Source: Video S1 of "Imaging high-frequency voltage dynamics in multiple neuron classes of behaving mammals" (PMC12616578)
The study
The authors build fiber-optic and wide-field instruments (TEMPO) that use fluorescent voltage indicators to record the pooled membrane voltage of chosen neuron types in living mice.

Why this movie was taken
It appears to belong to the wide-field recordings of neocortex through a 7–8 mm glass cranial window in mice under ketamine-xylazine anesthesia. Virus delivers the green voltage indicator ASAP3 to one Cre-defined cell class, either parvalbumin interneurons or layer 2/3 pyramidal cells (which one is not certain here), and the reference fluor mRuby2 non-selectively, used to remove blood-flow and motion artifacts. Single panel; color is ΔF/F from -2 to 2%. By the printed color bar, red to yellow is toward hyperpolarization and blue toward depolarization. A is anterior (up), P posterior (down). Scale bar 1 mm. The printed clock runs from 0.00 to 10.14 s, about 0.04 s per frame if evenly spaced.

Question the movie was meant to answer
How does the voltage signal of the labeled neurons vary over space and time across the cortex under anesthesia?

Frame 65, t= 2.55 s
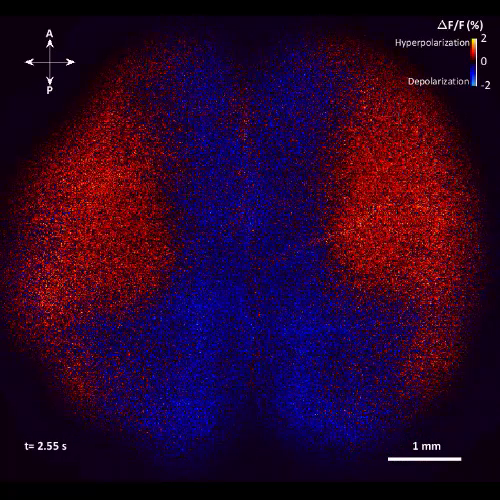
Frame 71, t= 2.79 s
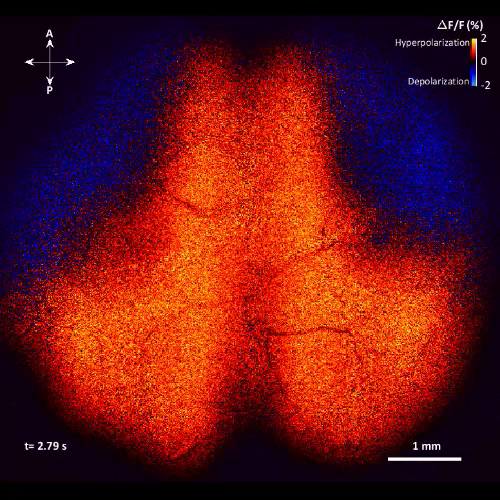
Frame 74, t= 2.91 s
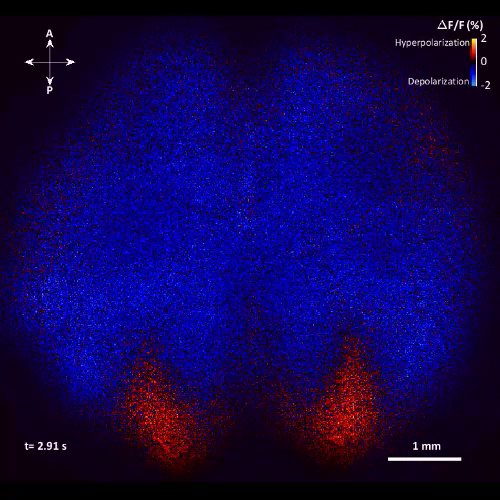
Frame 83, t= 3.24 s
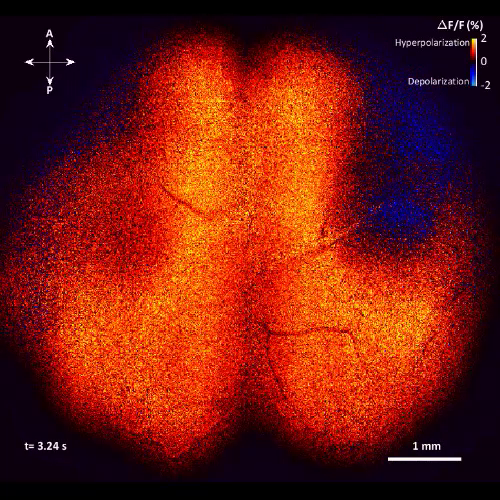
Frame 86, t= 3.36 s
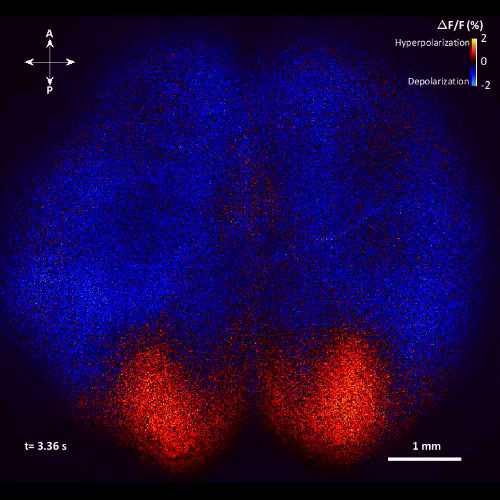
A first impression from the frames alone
A bilateral parietal island behaves as its own module, lagging in both polarities. Seen: the labeled neurons of these islands remain hyperpolarized within depolarized surroundings at 1.44 and 8.07 s, and in broader form at 8.52 s. At 6.06 s they are the opposite, strongly depolarized while neighboring cortex is silenced. They are also among the least hyperpolarized tissue in broad Down states at 3.18, 4.92, 6.15 and 10.14 s. Inference: because the contrast reverses sign, weak expression or poor optical access alone cannot explain it. A locally slower circuit, a distinct thalamic input, or longer Up and Down states could. The weak Down-state amplitude may simply be the late phase of a lagging area.

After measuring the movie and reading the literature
Paired touch-cortex patches occasionally flip state last
In one anesthetized mouse, a matching pair of roughly 1-mm patches, probably in touch cortex, briefly held its old voltage state after the cortex around it had flipped, but clearly so in only about 4 or 5 of 15 episodes in which the patches stood out, and in most wave cycles the patches were not last.

Under ketamine-xylazine, mouse cortex alternates between depolarized and hyperpolarized states that travel as delta waves. In this movie two matching patches, about 1 mm wide and 1.6 mm either side of the midline, sometimes stand out. At 1.44 and 8.07 s they stay hyperpolarized after nearby cortex has depolarized; at 6.06-6.09 s they stay depolarized while nearby cortex falls silent. The first reader's observation is real.

The stronger claim, that they lag in both polarities as their own module, must be narrowed. I tested every usable flip against the surrounding sectors. The patches were later than all of them in 1 of 18 and 0 of 17 flips toward hyperpolarization, and in 4 of 17 and 3 of 15 toward depolarization. The last figures are among the highest of 137 positions, but still a minority of cycles. Of 15 episodes in which the patches stood out, 4 are clean holdovers, a fifth is clear by eye, and only one of these is depolarized.

What remains is a place effect. The disc-against-ring contrast is strong in both signs at these sites (left up to 12 and 12 frames, right 8-10; median elsewhere 1 and 0), although a frontal midline edge matches it. Contrasts in the two hemispheres move together, r=0.93, and signal size inside and around the patches is nearly equal, so a static expression map does not explain it.

The patches follow anterolateral cortex in 68 of 78 flips and precede visual cortex by a median 59-77 ms. The average phase map is a smooth gradient with no patch in it, and activity is largely shared with adjoining lateral cortex (r=0.76-0.84). They are not slow: state durations match lateral cortex. I favor a somatosensory subfield at the boundary between an anterolateral and a posteromedial domain, isolated when these are in opposite states. A few episodes, such as one skipped swing at 9.3 s, suggest local differences in recruitment. Area name, thalamic cause and generality are untested; this is ten seconds from one animal.

The paper reports the travelling waves; in Figures 4 and S6 and the passages found it does not mention the patches. The other anesthesia movie, a single wave, does not repeat them. Bilateral somatosensory sinks and sources in delta waves are known (PMC8055070), as are bilateral limb motifs (PMC7026117). The occasional compact holdover of both signs is a modest new case.

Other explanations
1. Partly autonomous S1 module with its own input, about 18%. For: skipped swing at 235-239 (1 episode), patchy independent component. Against: strongly shared activity, failed last-to-flip test. Needed test, thalamic silencing or stimulation mapping, cannot be run here.

2. Slower circuit with longer states, about 3%. Against: dwell medians 240/225 ms, like lateral cortex and shorter than medial depolarized dwell of 390 ms; spectral centroid 2.8 Hz against 2.3-2.4 Hz in the ring.

3. Chance wave geometry, about 12%: waves from several sides leave remnants where they meet. For: few clean holdovers (4-5 of 15), irregular order. Against: repetition at one site.

4. Static expression, vessel or display map, about 4%. For: island map correlates -0.46 with SD map. Against: sign reverses; disc/ring SD 0.96 and 1.00; isolation survives per-pixel SD normalization.

5. Residual hemodynamics or motion, about 3%. Local flips of 1-3 frames are too fast for blood flow; reference channel not shown.

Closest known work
NEAREST: PMC8055070 (passages read): delta-wave voltage imaging of both hemispheres in anesthetized mice. Mode 5 is a sink or source in somatosensory cortex on both sides; sources prefer S1; the S1 wave can slow relative to frontal cortex. Same: bilateral S1 singularity at a preferred place. Left as new: a compact subfield briefly holding the old state, of both signs (4 hyperpolarized at most including one by eye, 1 depolarized).

PMC7026117 (passages read): spontaneous, bilateral forelimb, hindlimb and whisker depolarization motifs, isoflurane and awake. Differs: no retained hyperpolarization or lag.

PMC5401891 (passages read): global motifs from somatosensory to visual or retrosplenial cortex, barbiturate. Same direction, larger scale.

PMC7189682, PMC7835516 (openings only): optical slow waves; local asynchrony in burst suppression.

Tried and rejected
Results against the reading: last-to-flip test mostly negative. Average phase map has no island peak, only +11/+2 ms against ring -2/-8. Frontal midline edge is equally isolated. Frame 257 ordinary. MMC2 does not repeat it. 'Longer states' rejected by dwell times.

Methods: derivative cross-correlation gave mostly 0 to 4 ms for these areas despite visible event delays, so it is not used as a negative. First lag run invalid because of masked pixels. No repeated frames. Printed clock steps are 30 or 60 ms. Colors were converted to a signed score, not calibrated dF/F.

